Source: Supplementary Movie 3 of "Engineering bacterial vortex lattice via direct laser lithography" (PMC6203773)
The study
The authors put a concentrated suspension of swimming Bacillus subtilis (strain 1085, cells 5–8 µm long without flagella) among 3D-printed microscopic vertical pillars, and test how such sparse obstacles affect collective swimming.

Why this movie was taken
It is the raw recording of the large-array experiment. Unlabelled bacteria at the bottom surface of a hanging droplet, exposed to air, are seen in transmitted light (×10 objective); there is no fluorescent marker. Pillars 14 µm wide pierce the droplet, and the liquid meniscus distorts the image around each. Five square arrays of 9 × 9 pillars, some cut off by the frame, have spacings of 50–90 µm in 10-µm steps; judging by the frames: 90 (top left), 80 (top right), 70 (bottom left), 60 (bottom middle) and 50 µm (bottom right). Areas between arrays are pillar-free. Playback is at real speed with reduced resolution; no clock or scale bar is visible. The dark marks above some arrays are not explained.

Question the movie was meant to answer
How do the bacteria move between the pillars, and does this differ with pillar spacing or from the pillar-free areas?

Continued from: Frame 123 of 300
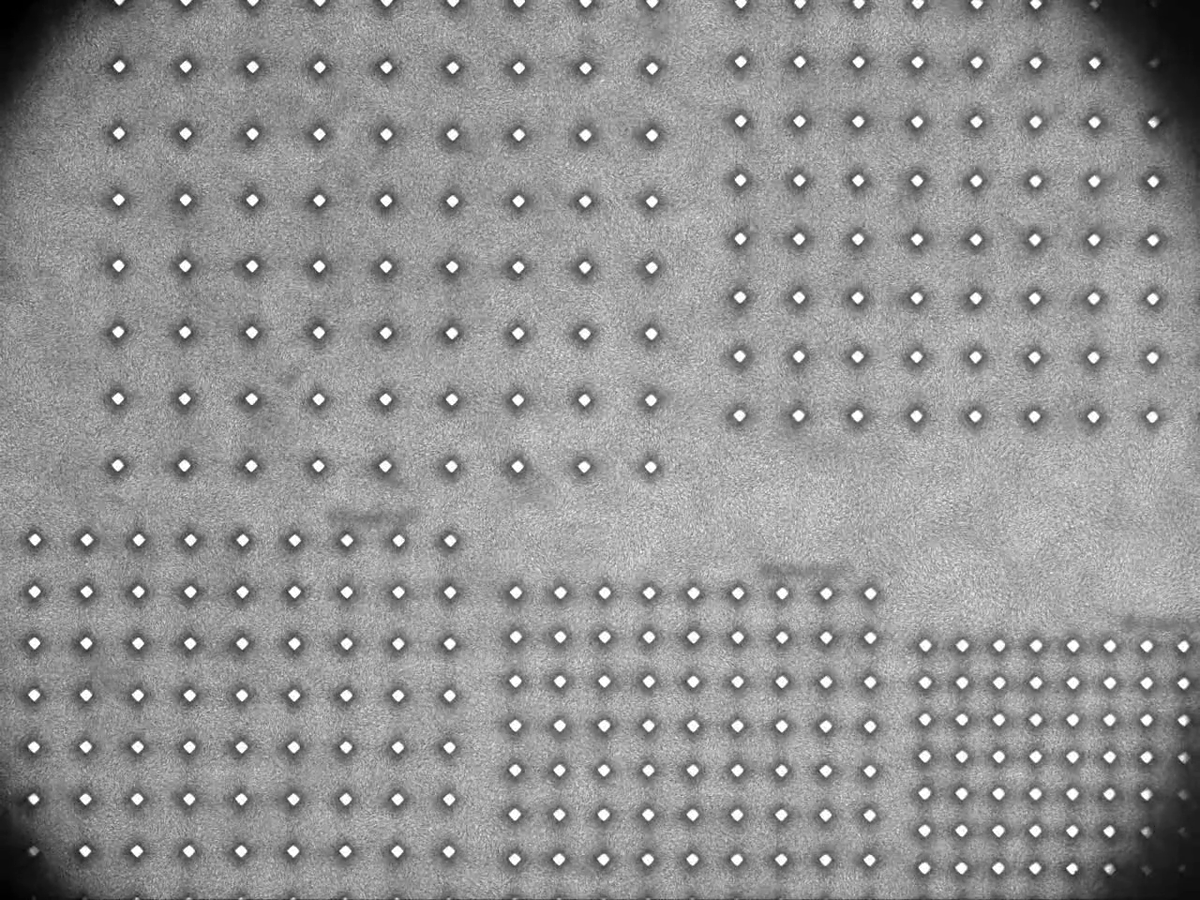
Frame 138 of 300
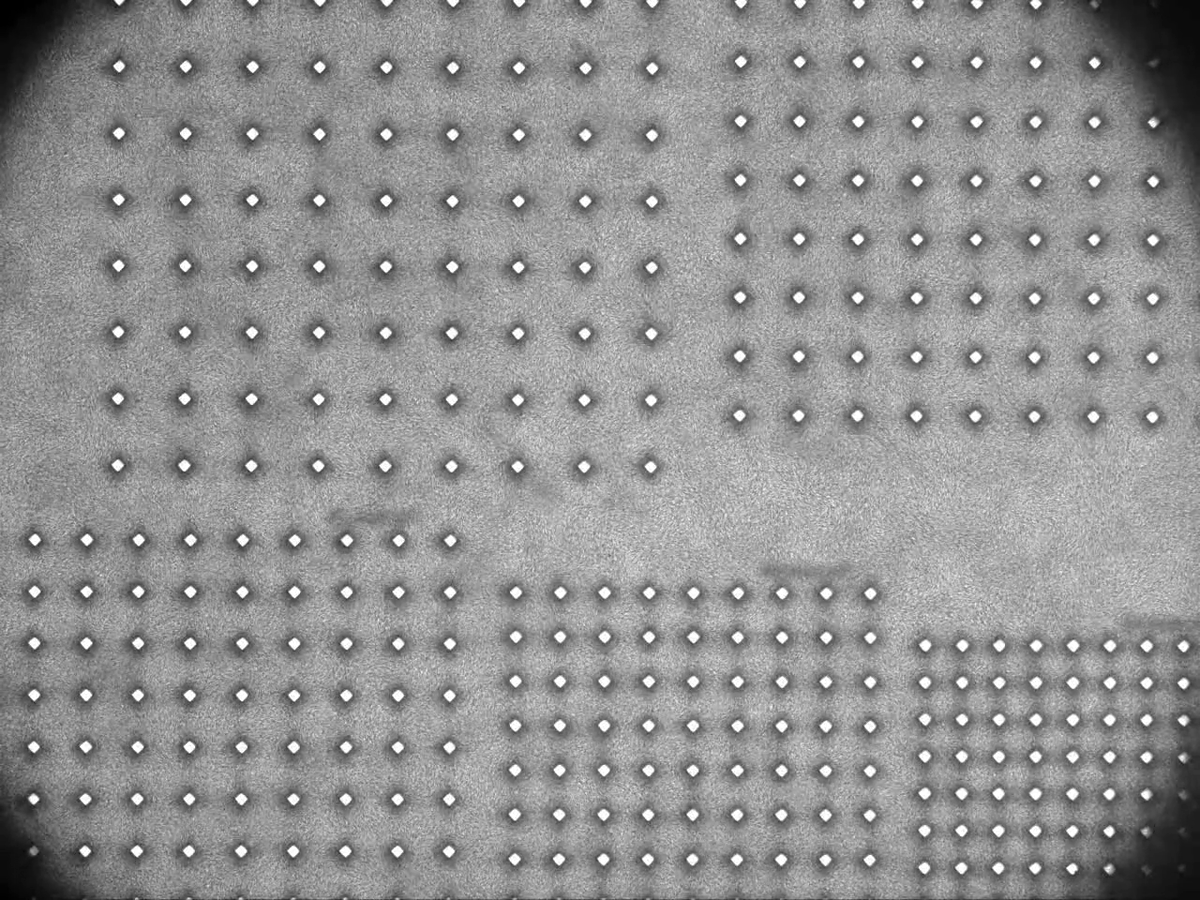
The group at the centre of a 90 µm whirl thins without being swept away. Its dark smudge is clear at first and becomes more diffuse, but a faint oblique band remains in the same space at the end. The whirl there keeps its sense of rotation, opposite to its neighbours, so the core still holds rods while exchanging some of them with the surrounding flow.

At that array's lower edge, the weak patch persists, and by the end a faint slanting streak runs from between the pillars into the open fluid. It may be aligned rods spanning the porous boundary, where cells can pass between ordered and disordered flow.

The patch below the 80 µm array fades only partly. Flagellar reversals can make single *B. subtilis* tumble, but in such crowds neighbours and shared flow probably do most of the reorienting, so whole patches change together.

The dependence on spacing continues: over 90% of neighbouring spaces counter-rotate at 70 and 60 µm, 77% at 80 and 70% at 90 µm. At 70 µm only two of 48 spaces break the pattern, both in the outer row or column.

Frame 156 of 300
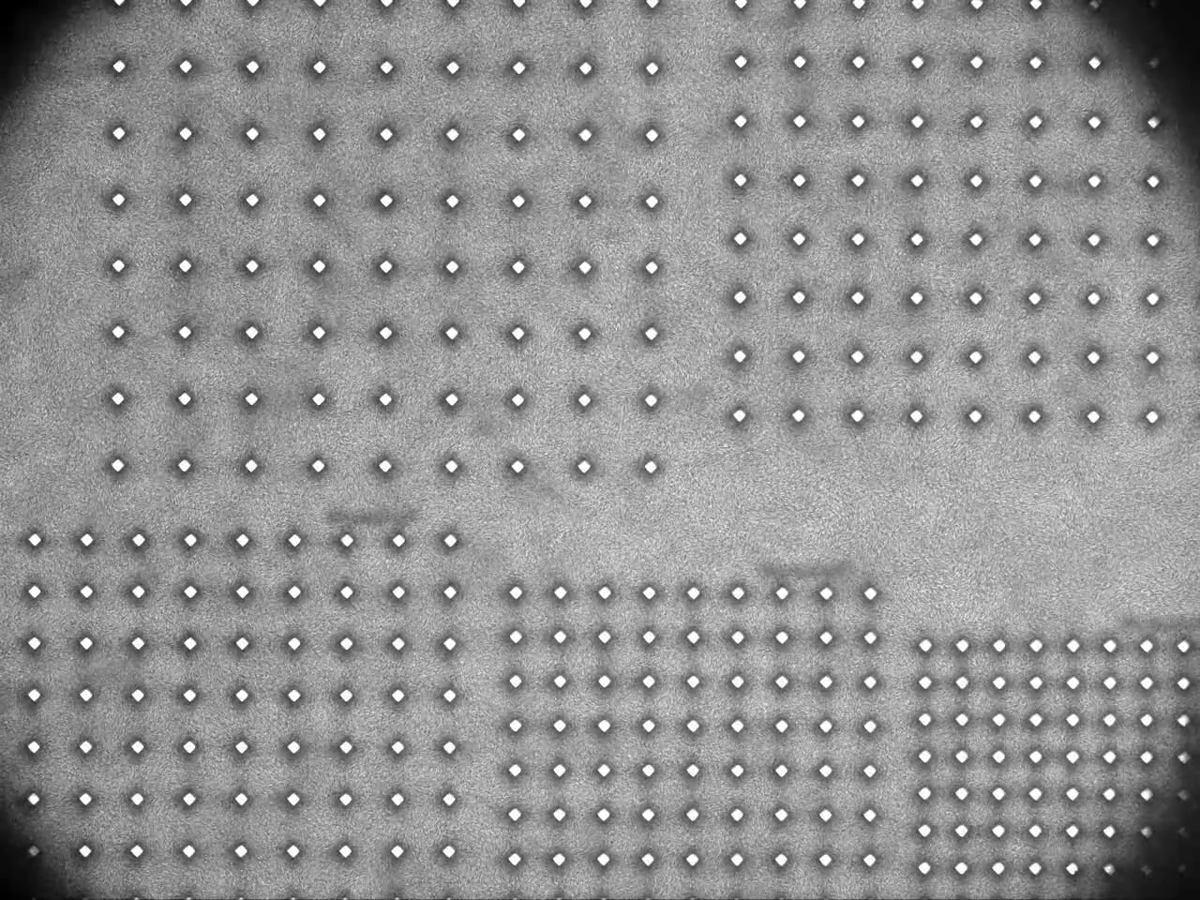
The bacteria concentrate one group in a space between four 90 µm pillars, but the flow is already moving it. The slanting streak at the array's lower edge parts into a compact smudge inside the array and a weaker streak just below it. The smudge darkens near the middle of its space, then drifts roughly 10 µm toward the next row in about ten frames, as the grain around it does. The space has only weak rotation, in the same sense as its neighbours, so this is slow through-flow rather than the core of a counter-rotating whirl.

A similar patch emerges midway through the interval in the pillar-free gap between the 90 and 80 µm arrays and grows darker and more compact. Groups can therefore linger where flow is slow, with or without four surrounding pillars.

Rotation remains the better test. At 70 µm 96% of neighbouring spaces counter-rotate and a single space breaks the pattern; at 60 µm it is 91%. At 80 and 90 µm it is down to 68% and 65%, with most of the exceptions along the array edges, where the open flow probably intrudes.

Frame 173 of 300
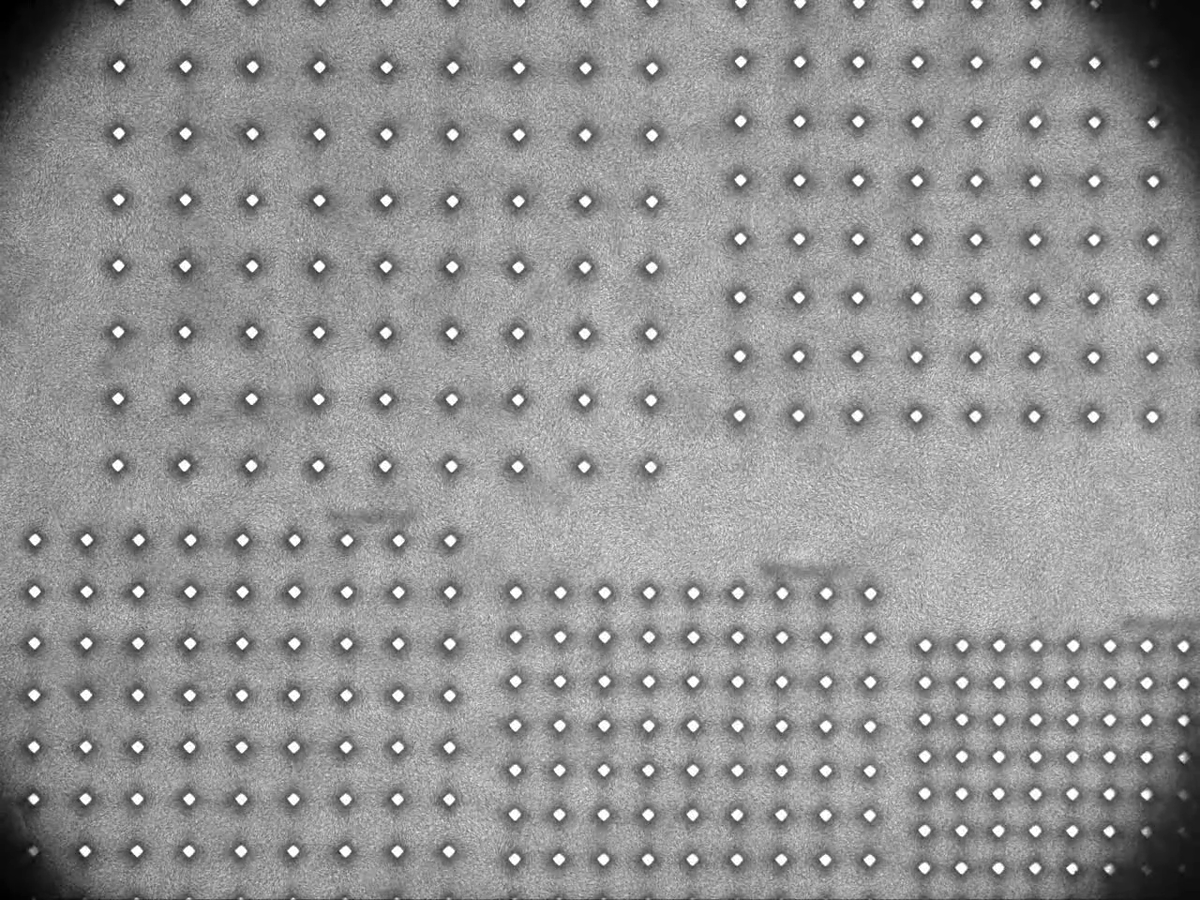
The ordered pattern slips for the first time in the 70 µm array. Five of its 48 spaces turn against the checkerboard, all in the two rows nearest the open strip, and counter-rotating neighbours fall to 85%. The disturbance probably comes in from the turbulent fluid outside, or from the flow's own fluctuations; the interior farther in keeps its senses. At 60 µm 94% of neighbours still counter-rotate.

The compact smudge among the lower 90 µm pillars pales while it is carried some 20–30 µm toward the next row, so drift as well as mixing removes it from its space. The patch in the pillar-free gap beside it shifts slightly and stays distinct until close to the end, and the streak just below the array becomes diffuse. The group within the pillars thus lasts no longer than the one outside, as expected where through-flow rather than a whirl fills the space.

Movement in depth could add to the fading: aerotaxis and sinking probably both bring cells to the air-exposed bottom surface, while the flow may carry some back up, out of focus. At 80 and 90 µm, counter-rotating neighbours stay at 74% and 68%.

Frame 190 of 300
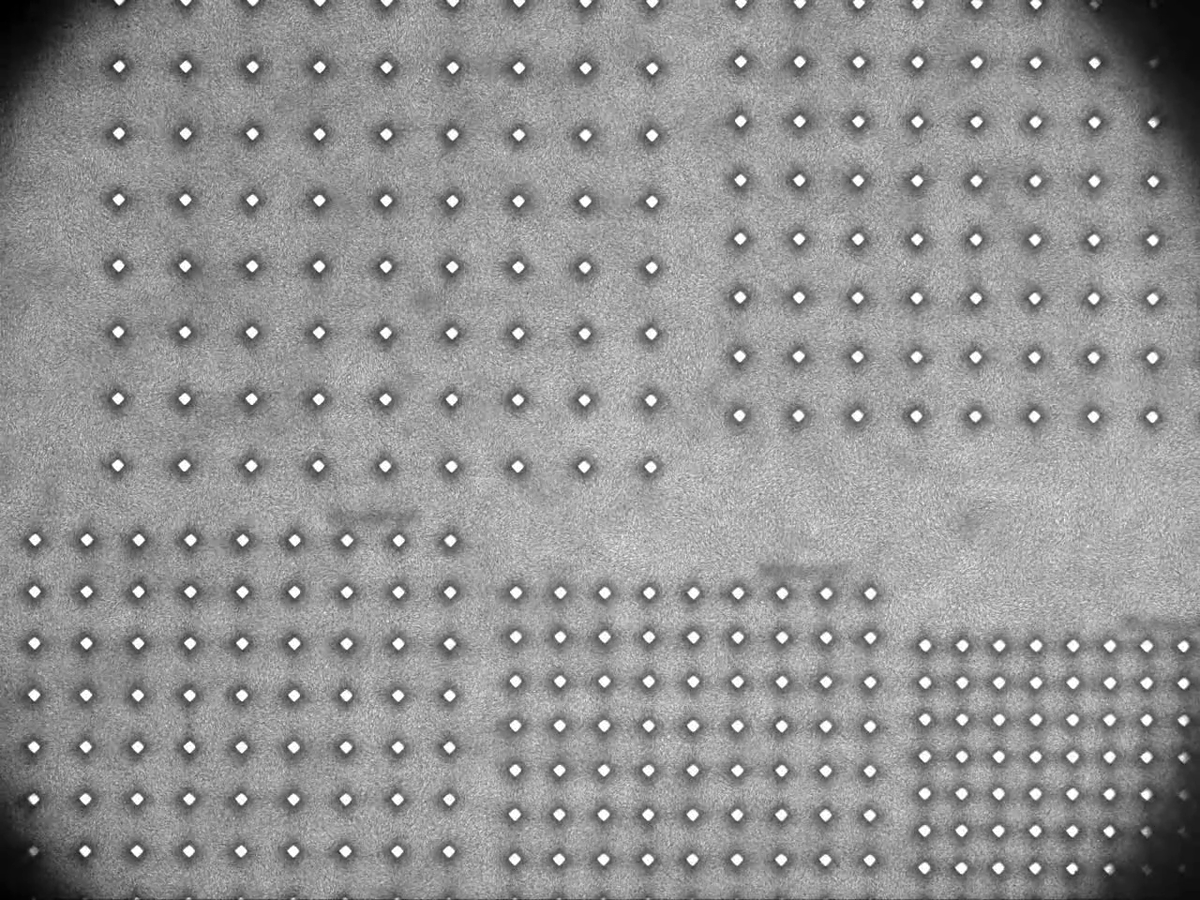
The bacteria assemble two groups that meet different fates because the flow under them differs. Inside the 90 µm array, a compact smudge emerges near the middle of a space between four pillars and stays there. The grain around it turns steadily in one sense, and all four neighbouring spaces turn the other way throughout, so this group sits in the core of a pinned whirl. In the open fluid above the 50 µm array, a broader dark patch becomes distinct in the last few frames, more than 100 µm from the nearest pillars, in grain moving about 2 µm per frame. Converging flow or a shared change in tilt could make either group, so pillars are not needed to form one.

In linked wells, adjacent bacterial vortices often rotate in opposite directions, because cells then move the same way along the opening they share. Here the same relation holds without walls: 93% of neighbouring 70 µm spaces counter-rotate, 89% at 60 µm, 71–73% at 80 and 90 µm. The 70 µm array has begun to repair, with three of 48 spaces still against the pattern, all near its edge.

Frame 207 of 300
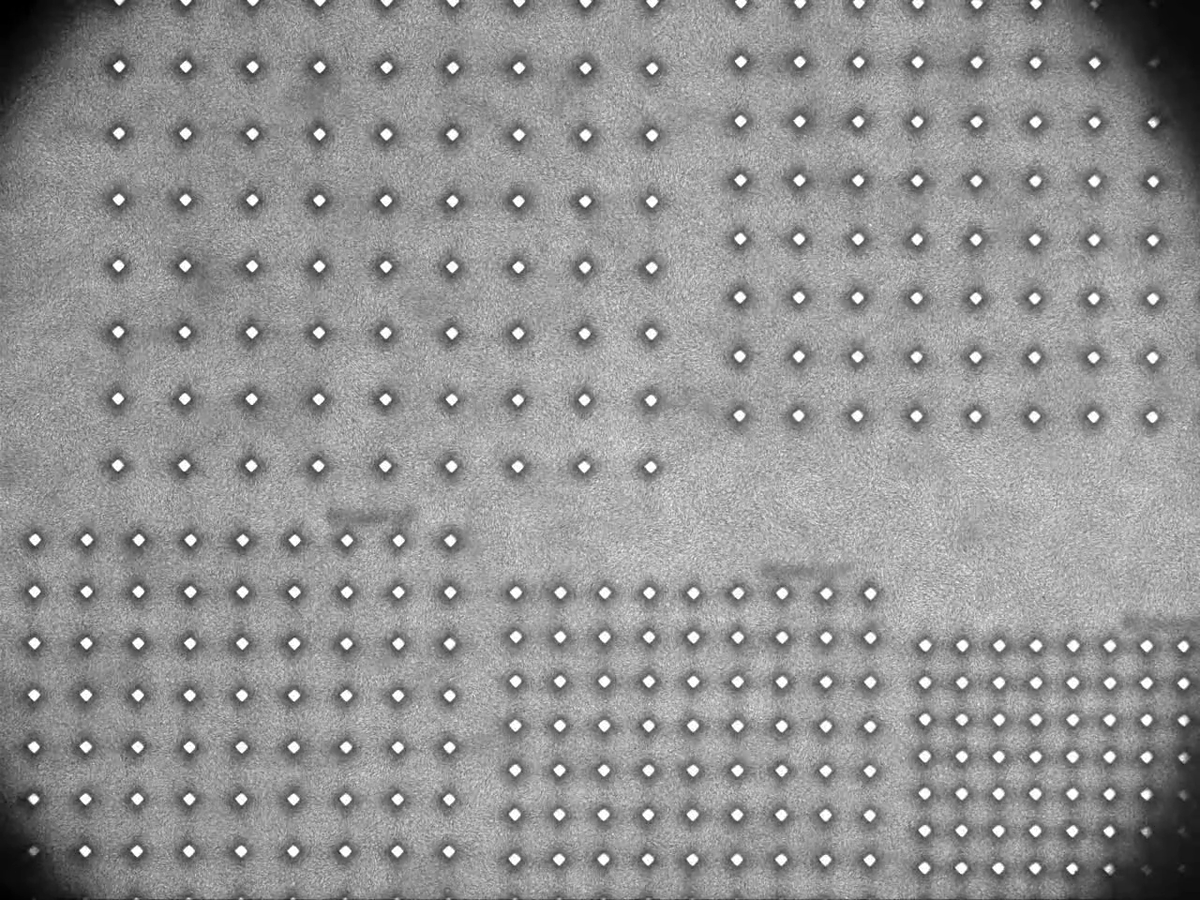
The bacteria draw a diffuse patch out into an elongated band in the pillar-free gap between the 90 and 80 µm arrays. A faint slanting smudge beside the 80 µm array's lower corner becomes more distinct about halfway through, then extends roughly crosswise toward the outermost 90 µm pillars, where the flow is slower than average. Stretching flow probably pulls the group out and aligns its rods, though a change in tilt could also redraw its outline.

Both groups from the previous interval thin but remain visible. The one centred among four 90 µm pillars stays in its whirl, while the one in open fluid drifts as it pales. A third group, beside another 90 µm pillar, has been darkening since the previous interval and is now clear, and a smudge also appears near the top of the array. These two lie nearer a pillar than the centre of their spaces, one of them where flow is about half the usual speed there.

The whirls strengthen their order meanwhile. Counter-rotating neighbours reach 96% at 70 µm, where one space is off the pattern, and 80% and 75% at 80 and 90 µm; 60 µm stays at 91%.

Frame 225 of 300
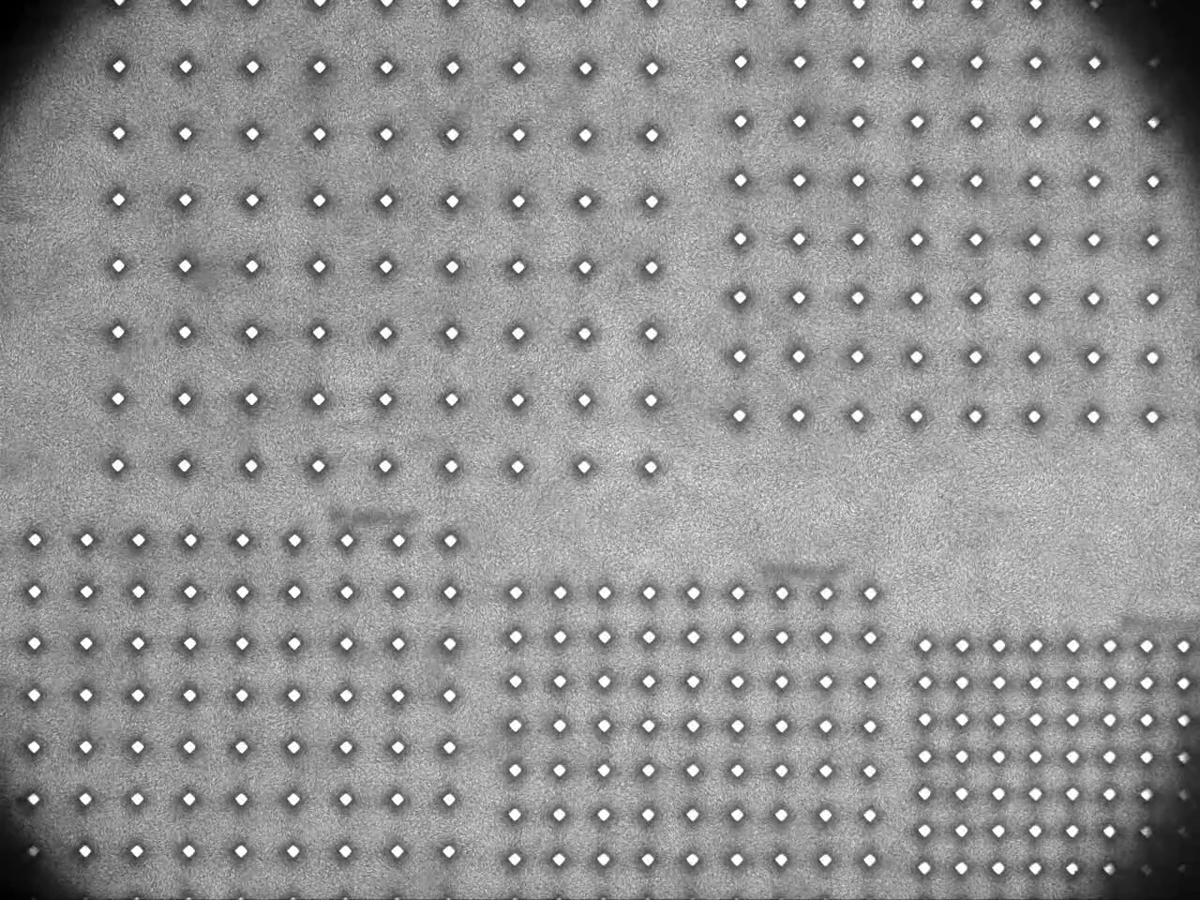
The bacteria disperse several visible groups, but one beside a 90 µm pillar persists. The band in the gap between the 90 and 80 µm arrays is drawn toward the outermost 90 µm pillars and fades late in the interval, and the open-fluid patch above the 50 µm array also goes, probably as shear and swimming mix their rods or as they leave focus. The smudge near the top of the 90 µm array does not disappear.

The group beside the pillar first stretches obliquely away from it, then becomes compact and ends partly in the gap toward the next pillar in the row. Liquid must slow to rest at a pillar's surface, and the grain here moves at about half the usual speed for this spot, so rods are swept away less readily. Lasting capture is less likely: in other work, swimmers escape more easily from tightly curved surfaces, and this pillar's radius is about one cell length. The group has been visible for about 40 frames, similar to the earlier open-fluid arc.

Circulation keeps its order: 95% of neighbouring 70 µm spaces counter-rotate, 89% at 60, and 75–76% at 80 and 90 µm, where fewer spaces now change sense.

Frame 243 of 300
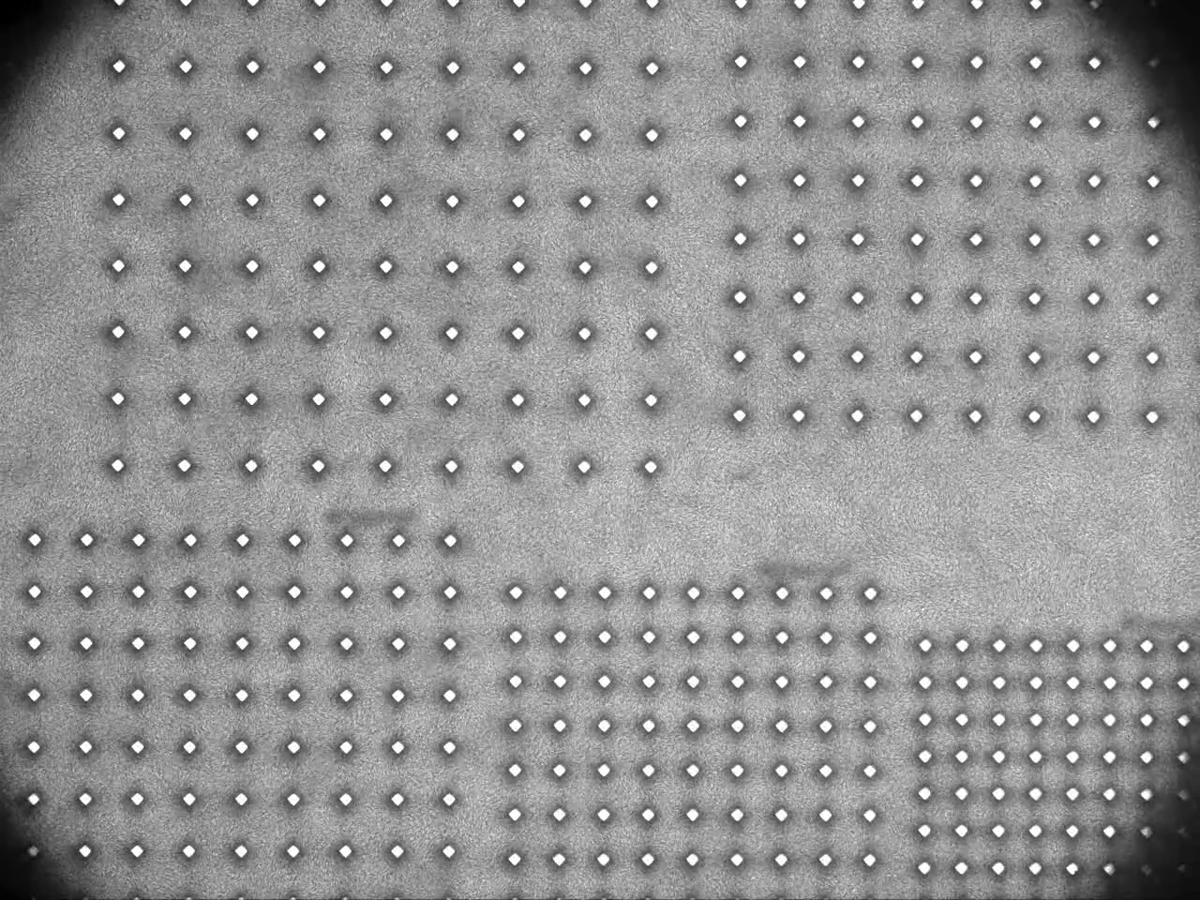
The checkerboard of whirls becomes complete in the 70 µm array: every neighbouring pair of its 48 visible spaces counter-rotates, including those along the edge that had slipped. The 80 µm array improves too, to 87%, with only one space changing sense since the previous interval, while 60 and 90 µm are at 90% and 73%. The 70 µm array probably reaches full order because its spacing is close to the natural whirl size; in the pillar-free fluid the local turning reverses over about 65 µm.

The bacteria beside the 90 µm pillar disperse slowly rather than being swept away. Their smudge stays on the same side of the pillar, reaching into the gap toward the next one, and pales somewhat toward the end. The grain there hardly moves on average, so slow leakage by swimming and weak shear is sufficient, though a clump sinking slowly out of focus would look alike. The group has now lasted about 60 frames, longer than the arc and the open-fluid patch, in keeping with the slower flow near a pillar.

In the open fluid, a small dark streak ends up just below the 80 µm array's corner.

